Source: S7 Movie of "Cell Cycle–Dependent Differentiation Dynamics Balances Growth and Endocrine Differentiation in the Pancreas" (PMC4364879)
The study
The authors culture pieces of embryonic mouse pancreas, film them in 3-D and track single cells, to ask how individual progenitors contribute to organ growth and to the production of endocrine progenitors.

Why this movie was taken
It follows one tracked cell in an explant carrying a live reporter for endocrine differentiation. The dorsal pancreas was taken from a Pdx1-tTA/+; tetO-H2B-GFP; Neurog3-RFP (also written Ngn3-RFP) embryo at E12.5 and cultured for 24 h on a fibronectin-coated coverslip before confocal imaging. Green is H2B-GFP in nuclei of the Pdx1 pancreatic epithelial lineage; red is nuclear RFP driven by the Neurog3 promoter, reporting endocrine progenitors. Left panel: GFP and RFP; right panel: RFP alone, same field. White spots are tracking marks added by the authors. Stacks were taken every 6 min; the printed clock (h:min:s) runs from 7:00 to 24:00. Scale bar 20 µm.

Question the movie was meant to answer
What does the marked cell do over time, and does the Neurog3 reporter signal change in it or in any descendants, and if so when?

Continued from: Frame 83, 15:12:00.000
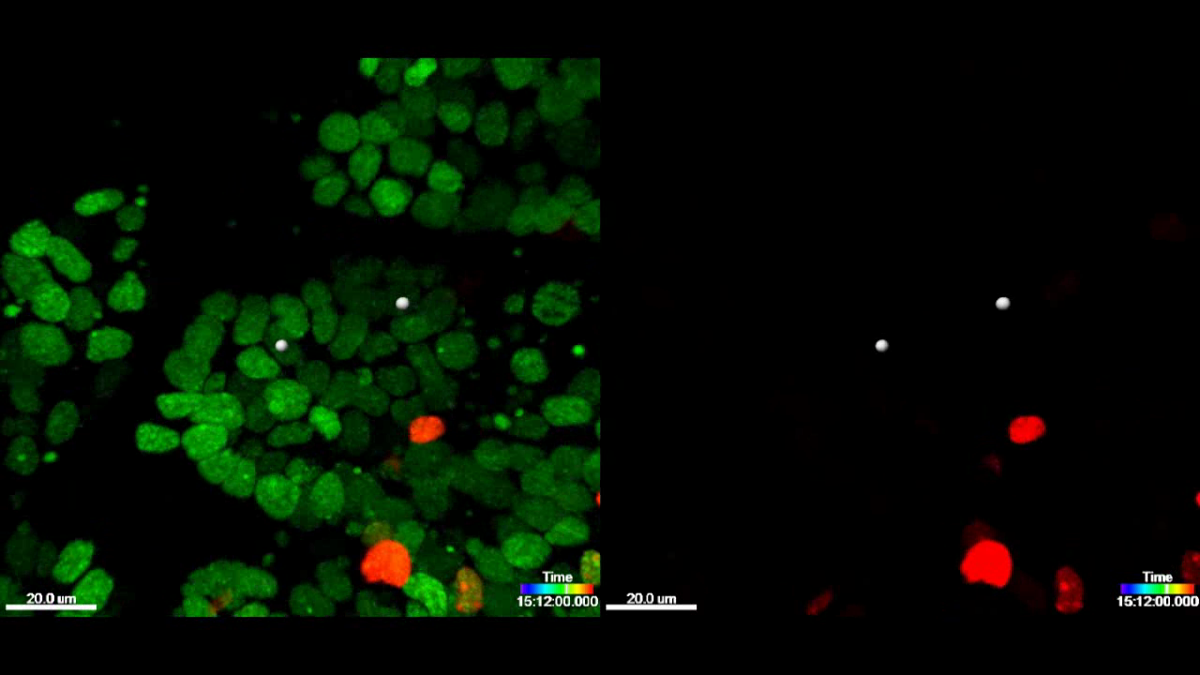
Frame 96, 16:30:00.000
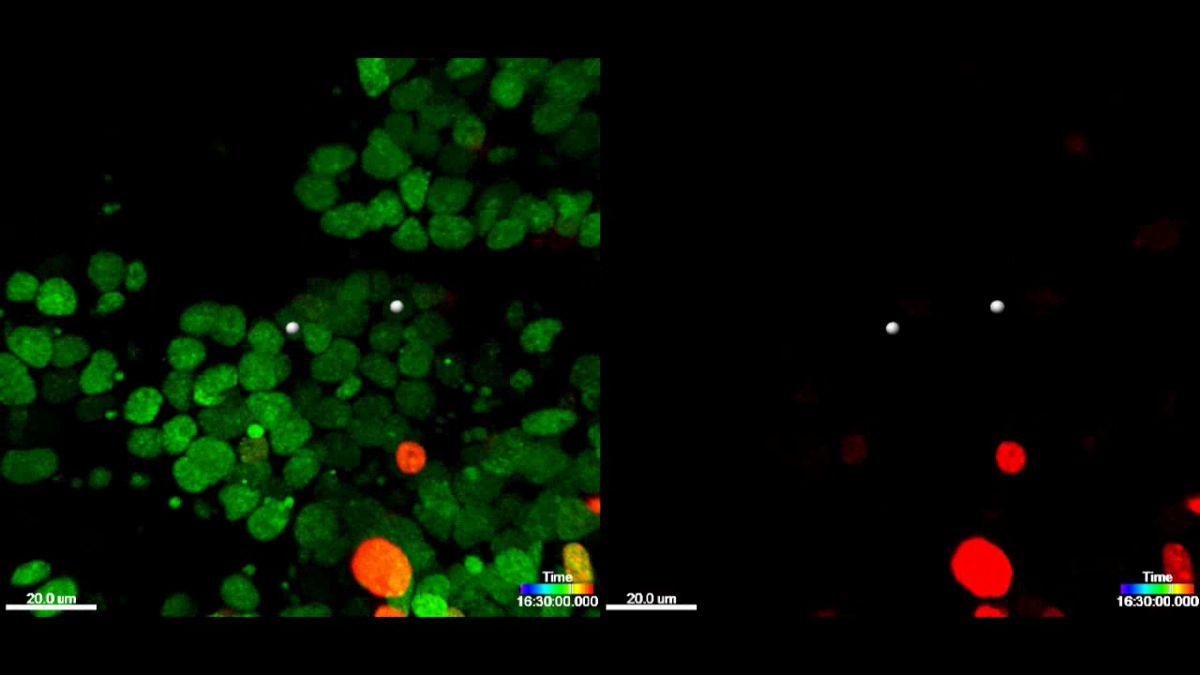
The sisters come back together and then part again, so the separation I called sustained at 15:12 was only temporary. Their spacing falls from about 29 µm to 16 µm by 15:48, holds through 16:06 and returns to 23–24 µm by 16:18, as nuclei shuffle within the fluid epithelium. Neither shows detectable Neurog3-RFP 7.5 h after birth. Faint RFP signals about 7 and 11 µm away probably belong to neighbours.

Progenitors nearby divide in a cluster: two form condensed-chromatin rosettes at 15:48, and by 16:06 several compact masses replace them, including a parallel flattened pair consistent with anaphase. A weak RFP nucleus appears beside a compact GFP globule at 15:36 and persists, from either depth movement or early reporter onset. The globule is probably apoptotic debris.

The largest committed nucleus elongates until 15:48, then becomes broad and round by 16:06. Release from confinement or reorientation is likely. Mitotic rounding is possible, but no condensed chromatin is visible.

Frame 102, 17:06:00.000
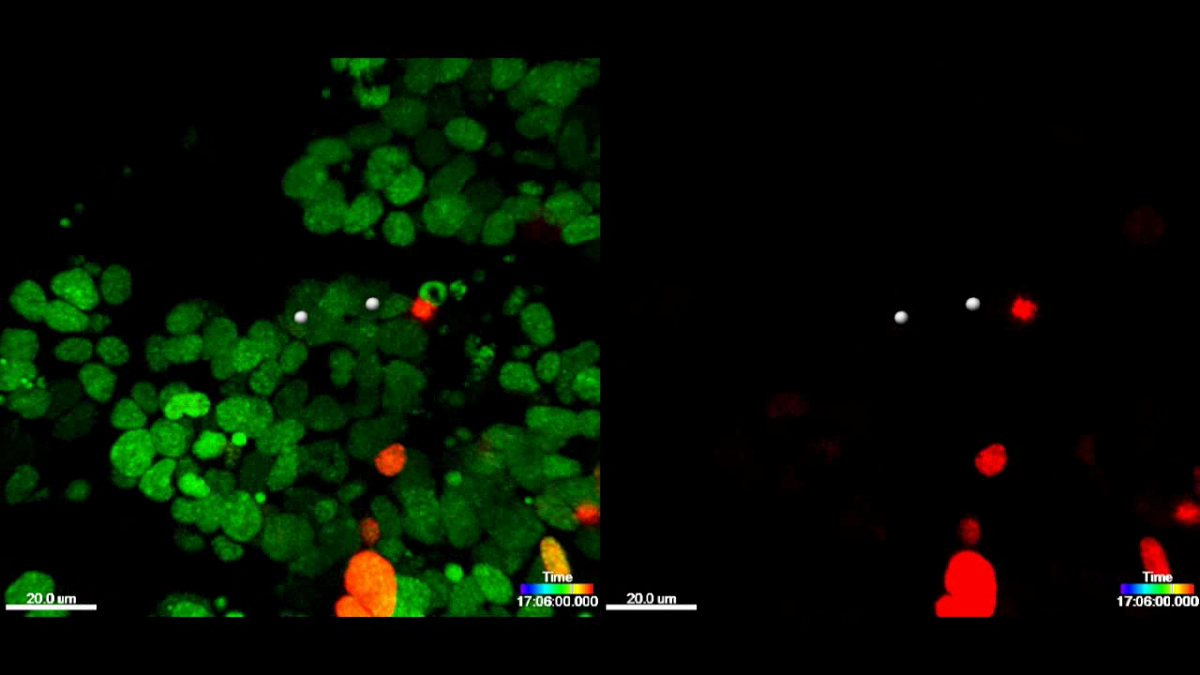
The sisters approach each other again: their spacing stays near 23–24 µm until 16:42, then falls to about 16 µm by 17:00 and holds, another reversal within a fluid epithelium. A weak RFP nucleus beside one sister at 16:36 slides past its mark and lies just below it by 17:06. It moves independently of the mark, so it is probably a neighbour, and neither sister shows RFP of its own about eight hours after birth. The strong RFP nucleus that comes into view is another neighbour, about 11 µm from the other sister. It flickers at 16:36–16:42 before persisting from 16:48, which fits a committed cell moving in depth better than sudden promoter activation. A ring of H2B-GFP touches it by 17:06, possibly marginated chromatin in a dying cell.

RFP-negative progenitors divide close by. Just beneath the sisters, one forms a rosette at 16:42, condenses further at 16:48 and has two compact masses about 12 µm apart at 16:54. Farther into the lobe, another condenses by 17:00 and has two masses at 17:06. The weak RFP nucleus beside that second division shrinks and fades, making early reporter onset there less likely.

The largest committed nucleus elongates and presses against its lower neighbour, while a small RFP nucleus emerges just above from 16:42. Committed cells may be gathering, although movement in depth could also align them.

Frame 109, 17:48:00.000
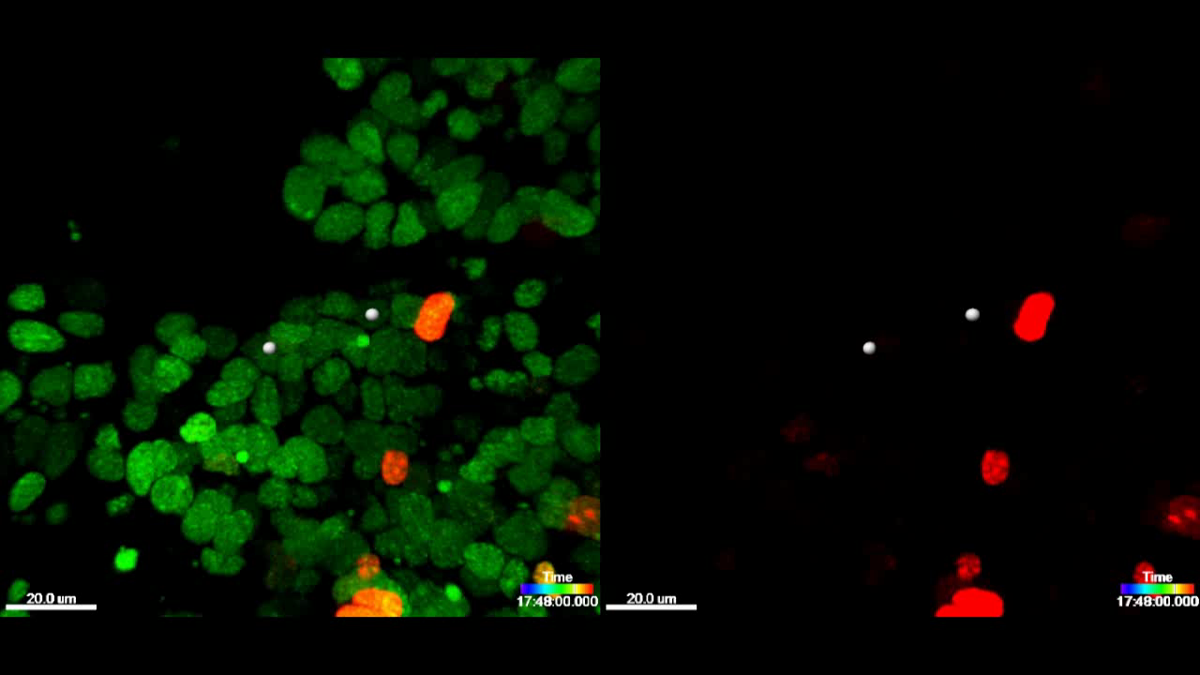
The sisters separate again, still without convincing Neurog3-RFP of their own. Their spacing rises from about 16 µm to 22 µm by 17:24 and then holds near 24 µm, mostly because one moves almost 10 µm and the other only about 2 µm. A barely detectable RFP nucleus stays 3–6 µm from the mobile sister from 17:18. It is the same weak nucleus that passed this sister before 17:06, and it now lies on a separate GFP-positive nucleus on the other side of the mark, so it is most likely a neighbour. The other sister shows no RFP almost nine hours after birth.

The strongly RFP-positive nucleus beside that second sister, now clearly carrying GFP, grows from a small patch to a full elongated profile by 17:36, consistent with a committed cell moving into the imaged depth. The H2B-GFP ring touching it breaks into fragments by 17:18, supporting cell death.

The weak RFP nucleus I described as fading near the earlier mitosis returns by 17:12, so its signal varied with depth. In the upper lobe, a progenitor's condensed chromatin parts into two masses between 17:06 and 17:18. Nearer the sisters, another progenitor rounds and its chromatin becomes coarse by 17:24, perhaps approaching mitosis, though no division follows yet.

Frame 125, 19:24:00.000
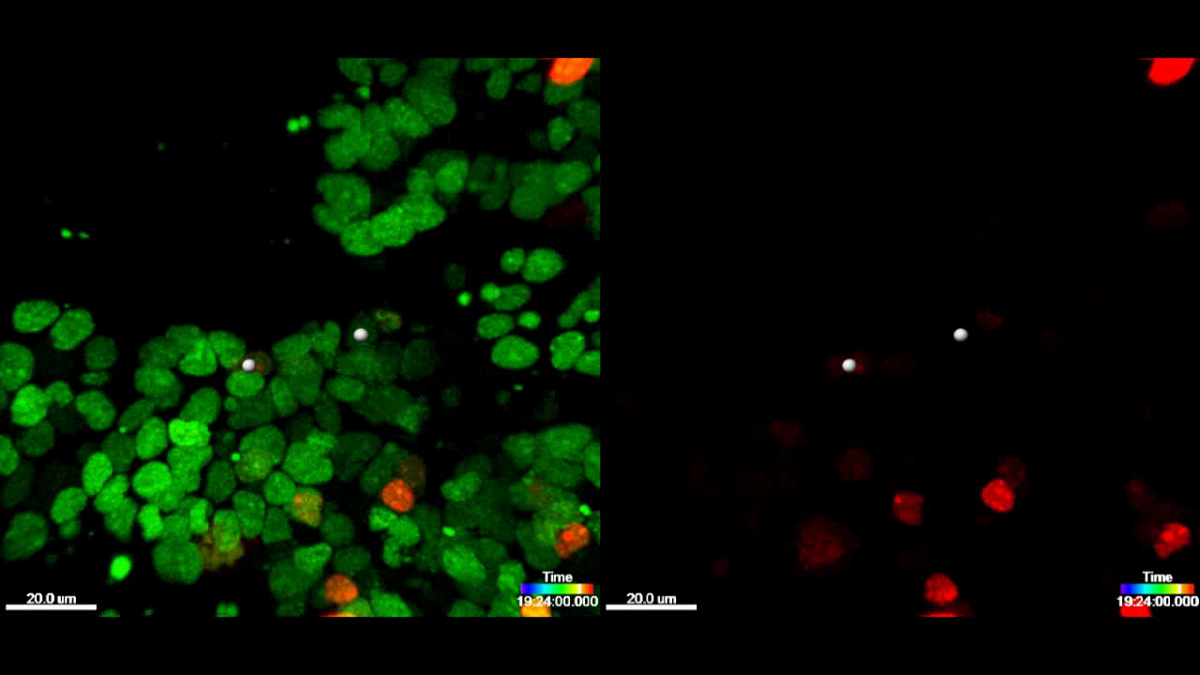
Weak Neurog3-RFP now appears at one sister's position, the best evidence so far that a descendant of the tracked cell is entering the endocrine programme. A trace is just discernible there by 18:48–19:06, and by 19:24 a dim RFP-positive nucleus surrounds the mark, about 10 h after birth. The weak RFP neighbour noted earlier trails 6–7 µm behind the mark from 18:06 and stays distinct from it.

Beside the other sister, another weak RFP nucleus comes into view by 18:36 and stays 4–7 µm from its mark. By 19:12–19:24 a separate dim, RFP-negative nucleus is resolved around the mark itself, so the RFP nucleus is a neighbour and this sister is still negative. The pair remains 23–28 µm apart.

Farther into the lobe, a cell that already expresses Neurog3-RFP enters mitosis. Its large, speckled nucleus rounds and brightens from 18:36. At 19:18 the RFP spills out around clumped chromatin, as expected when the nuclear envelope breaks down, and it is still diffuse at 19:24. Reporter onset therefore does not exclude another division.

The strongly committed neighbour of the second sister shortens, rounds and is gone by 19:24, probably by moving in depth. RFP-negative progenitors also show condensed, plate-like chromatin at 18:54, consistent with continuing mitosis.

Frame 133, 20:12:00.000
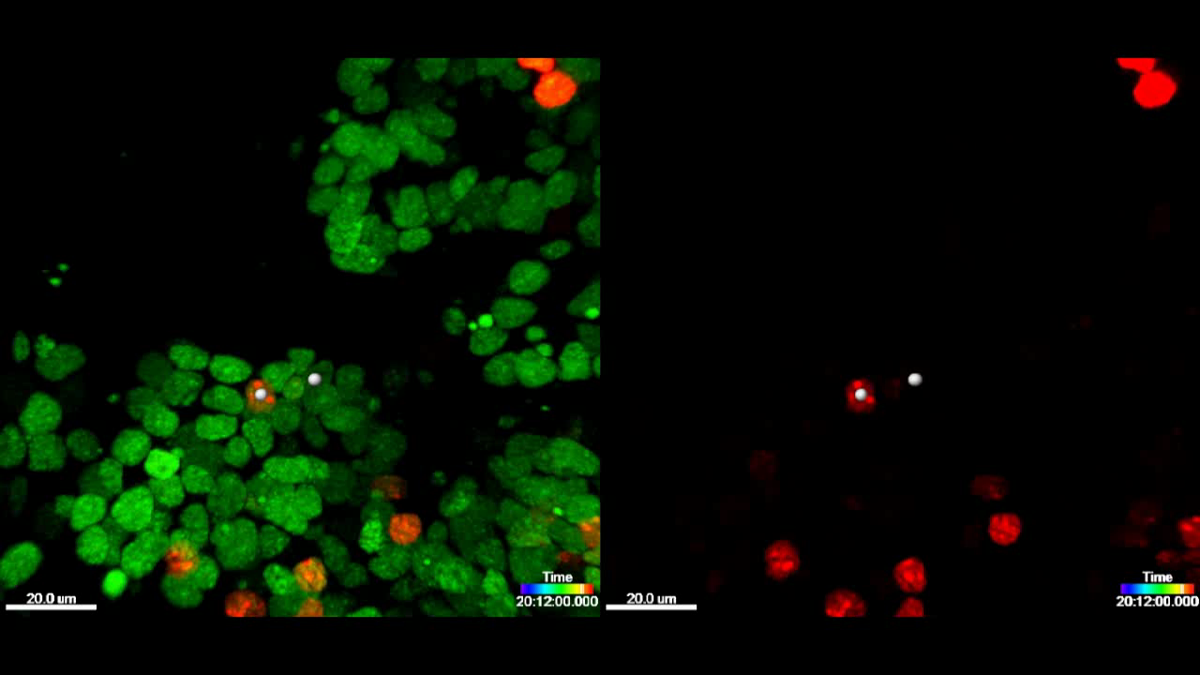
One daughter of the tracked cell is now clearly entering the endocrine programme. Neurog3-RFP in its weakly GFP-positive nucleus climbs from dim at 19:24 to distinct by 19:54 and bright by 20:12, about 11 h after birth. This rise, centred on the same tracked nucleus and about fourfold on the display scale, fits accumulating reporter better than simple depth movement, although depth may add to it. Promoter activity probably began earlier, hidden by reporter lag.

The other daughter has no certain RFP. The weak RFP nucleus beside it shrinks at 19:24 and is all but lost by 19:30, probably leaving the imaged depth. The faint RFP nucleus 5–6 µm from its mark at 20:12 is the neighbour that had trailed the first daughter and now lies between the two, so the sisters look asynchronous. They also converge from about 26 to 12–13 µm, the RFP-negative sister travelling farther.

Below, the Neurog3-RFP-positive cell that entered mitosis completes it. Its chromatin parts into two masses about 11 µm apart at 19:30 with RFP diffuse between them, and by 19:36 RFP is concentrated in two daughter nuclei. They touch at 19:48, then separate to about 17 µm, both strongly RFP-positive. A cell can therefore divide after switching on the reporter and pass it to both daughters.

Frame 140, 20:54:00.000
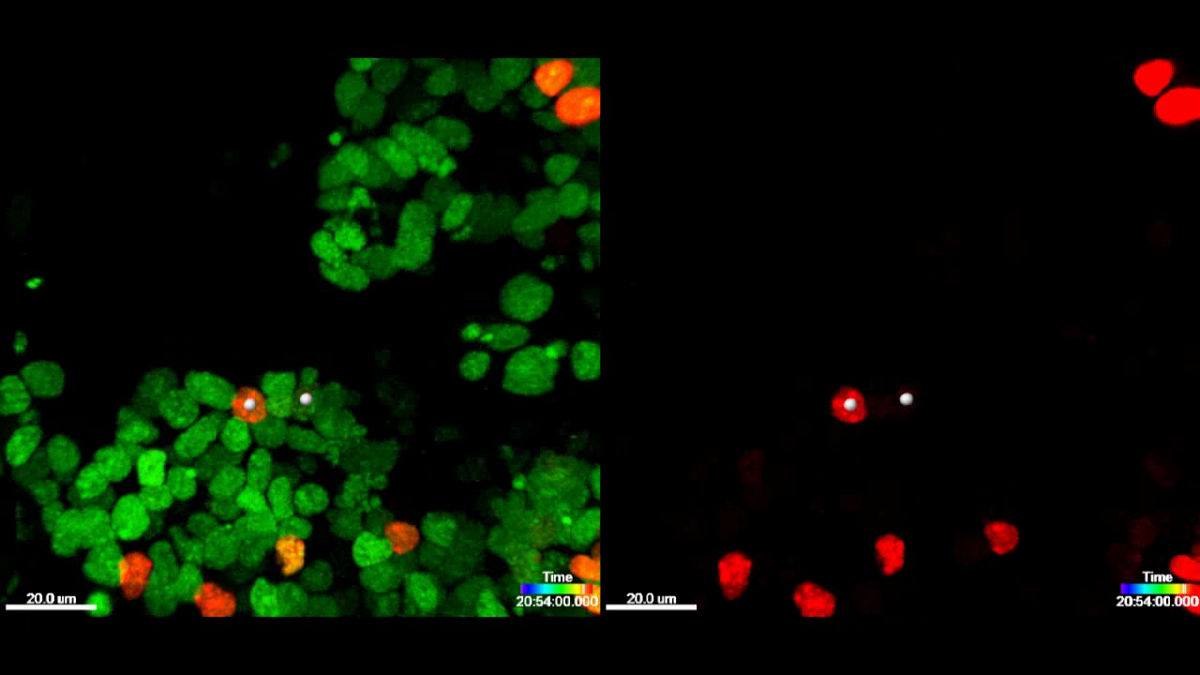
The RFP-positive daughter advances further into the endocrine programme. Neurog3-RFP in its nucleus, patchy at 20:12, becomes brighter and more evenly distributed by 20:54, nearly 12 h after birth. The increase is gradual and stays with the tracked nucleus, which supports continued reporter accumulation over simple depth movement.

Its sister may now be following. From about 20:36 a very faint RFP signal lies directly at its mark, over a dim, weakly GFP-positive nucleus, and it is slightly stronger by 20:54. It is barely above background and close to the weakly RFP-positive neighbour that lies between the sisters, so onset here, about 12 h after birth, is only tentative; if it rises, the sisters share a fate but differ in timing. They stay close, 9–13 µm apart.

Below, one daughter of the RFP-positive division travels about 10 µm while a bright progenitor nearby moves only about 2 µm, and another committed nucleus narrows around 20:36 before broadening, consistent with active squeezing. In the upper epithelium, an RFP-negative progenitor's chromatin forms a rosette at 20:42–20:48, suggesting mitosis, though no separation is clear.

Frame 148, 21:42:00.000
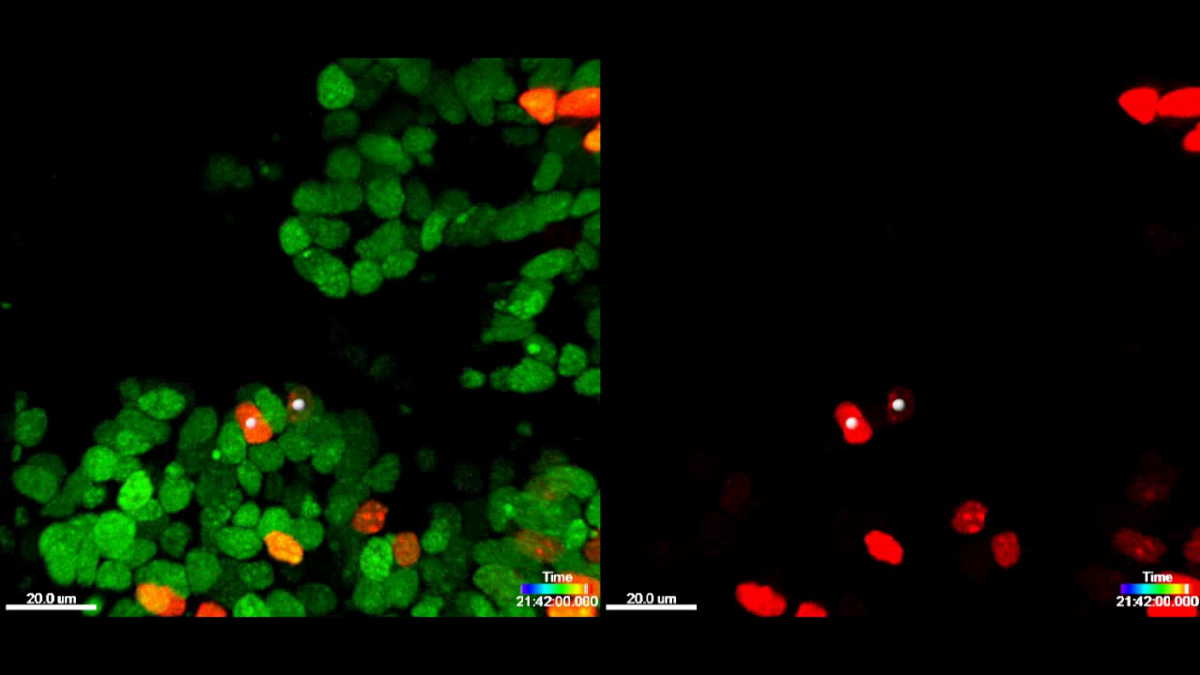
The second daughter now joins the endocrine programme, so both products of the 8:48–8:54 division express Neurog3-RFP. Its signal, barely above background at 20:54, is a faint patch beside the mark at 21:06–21:24 and becomes a dim but distinct nucleus around it by 21:42, nearly 13 h after birth. This gradual rise at the tracked, weakly GFP-positive nucleus supports the tentative onset I noted, although depth may contribute.

The first daughter keeps accumulating RFP, and its nucleus elongates by 21:12. It passed the same signal levels roughly two hours earlier, so the sisters share a fate but differ in timing. They stay about 10–13 µm apart. A strongly GFP-positive, RFP-negative nucleus lies between them, with the weakly RFP-positive neighbour wedged below it, so the daughters are not simply touching. Inheriting a primed state from their mother is a plausible explanation; a shared local environment is another.

Below, a speckled RFP nucleus emerges beside a committed cell from 21:18 and fills out by 21:36, too fast for reporter accumulation alone, so it probably moves into the imaged depth.

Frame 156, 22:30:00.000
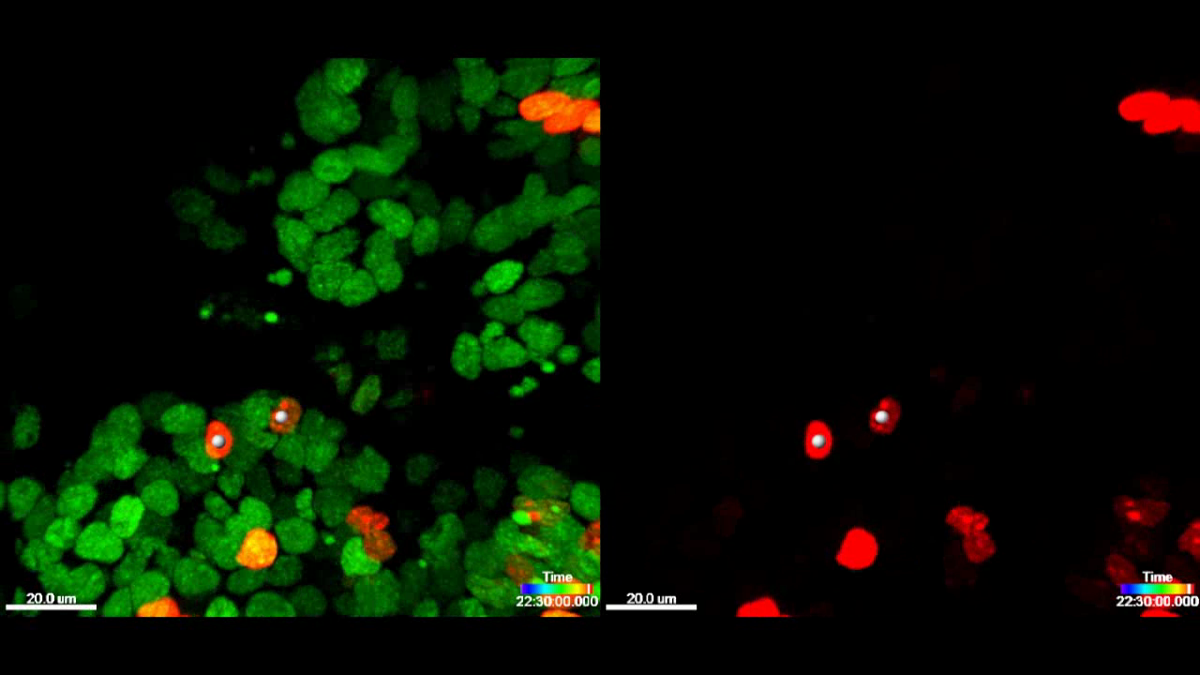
Both daughters are now advancing through the endocrine programme, with the second following the first. The later daughter's Neurog3-RFP, dim at 21:42, becomes distinctly brighter but still patchy by 22:24–22:30. That resembles its sister's appearance around 20:12 and supports a delay of roughly two hours. The sustained rise at the tracked nucleus strengthens the case for reporter accumulation over a passing shift in depth. The first daughter remains strongly RFP-positive.

The sisters move apart, from about 11–12 µm to 14–16 µm by 22:00, then hold. The first moves farther, about 8 µm against 5 µm; nearby progenitors drift similarly, so tissue flow probably contributes. Its nucleus broadens by 22:00 and narrows again by 22:24, suggesting it deforms or turns among its neighbours. Neither daughter visibly divides.

Below, the speckled RFP nucleus and its committed neighbour meet by 22:24, while a larger committed nucleus rounds. Compact GFP globules in the gap between epithelial lobes are probably apoptotic debris.

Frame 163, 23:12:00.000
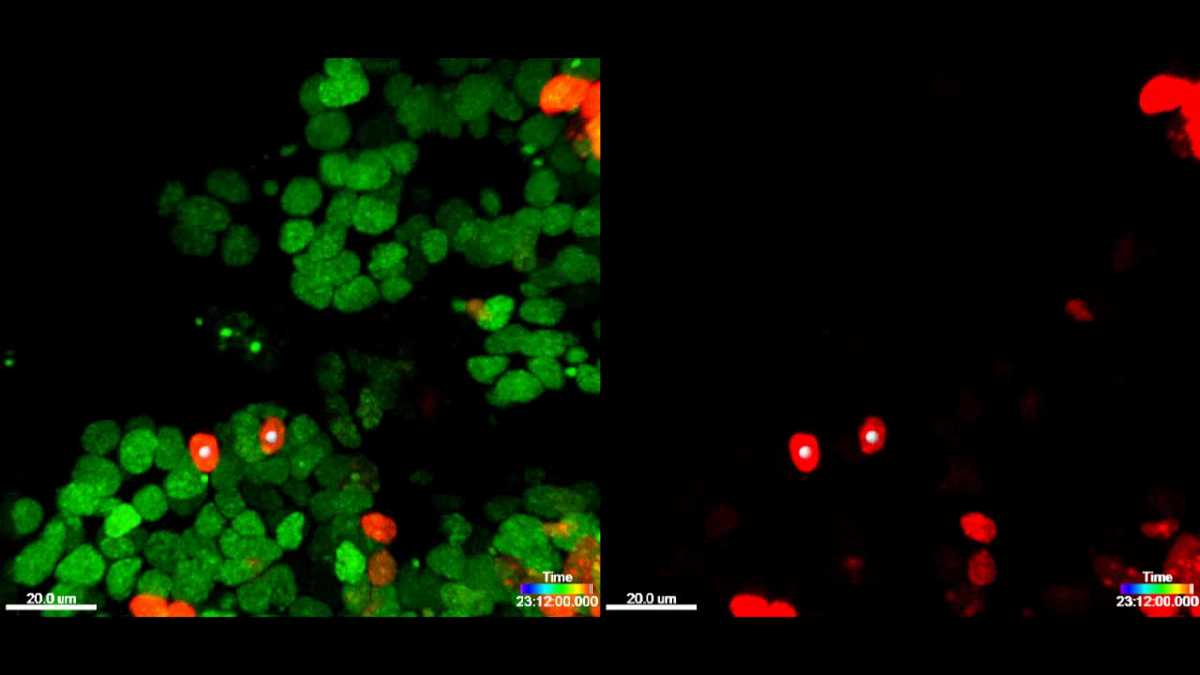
Both daughters continue into the endocrine programme, and the later one is narrowing the gap. Its Neurog3-RFP, patchy at 22:30, becomes brighter and more even through its nucleus by 23:12, about 14 h after birth, much as its sister's did between 20:12 and 20:54. This supports a similar course of reporter accumulation delayed by roughly two hours. The first daughter remains strongly positive and may be near display saturation, so similar brightness would not prove equal promoter activity. Neither visibly divides. They drift the same way by about 4–5 µm and stay 14–17 µm apart, consistent with local tissue flow carrying both.

The large committed nucleus below shrinks from 22:42 and is gone by 23:00, far too fast for RFP decay and probably a move in depth. The speckled committed nucleus and its neighbour become distinct and stack about 9 µm apart. In the other lobe, a small RFP body appears against a bright RFP-negative nucleus by 23:00; it could be a committed cell surfacing or a dying-cell fragment.

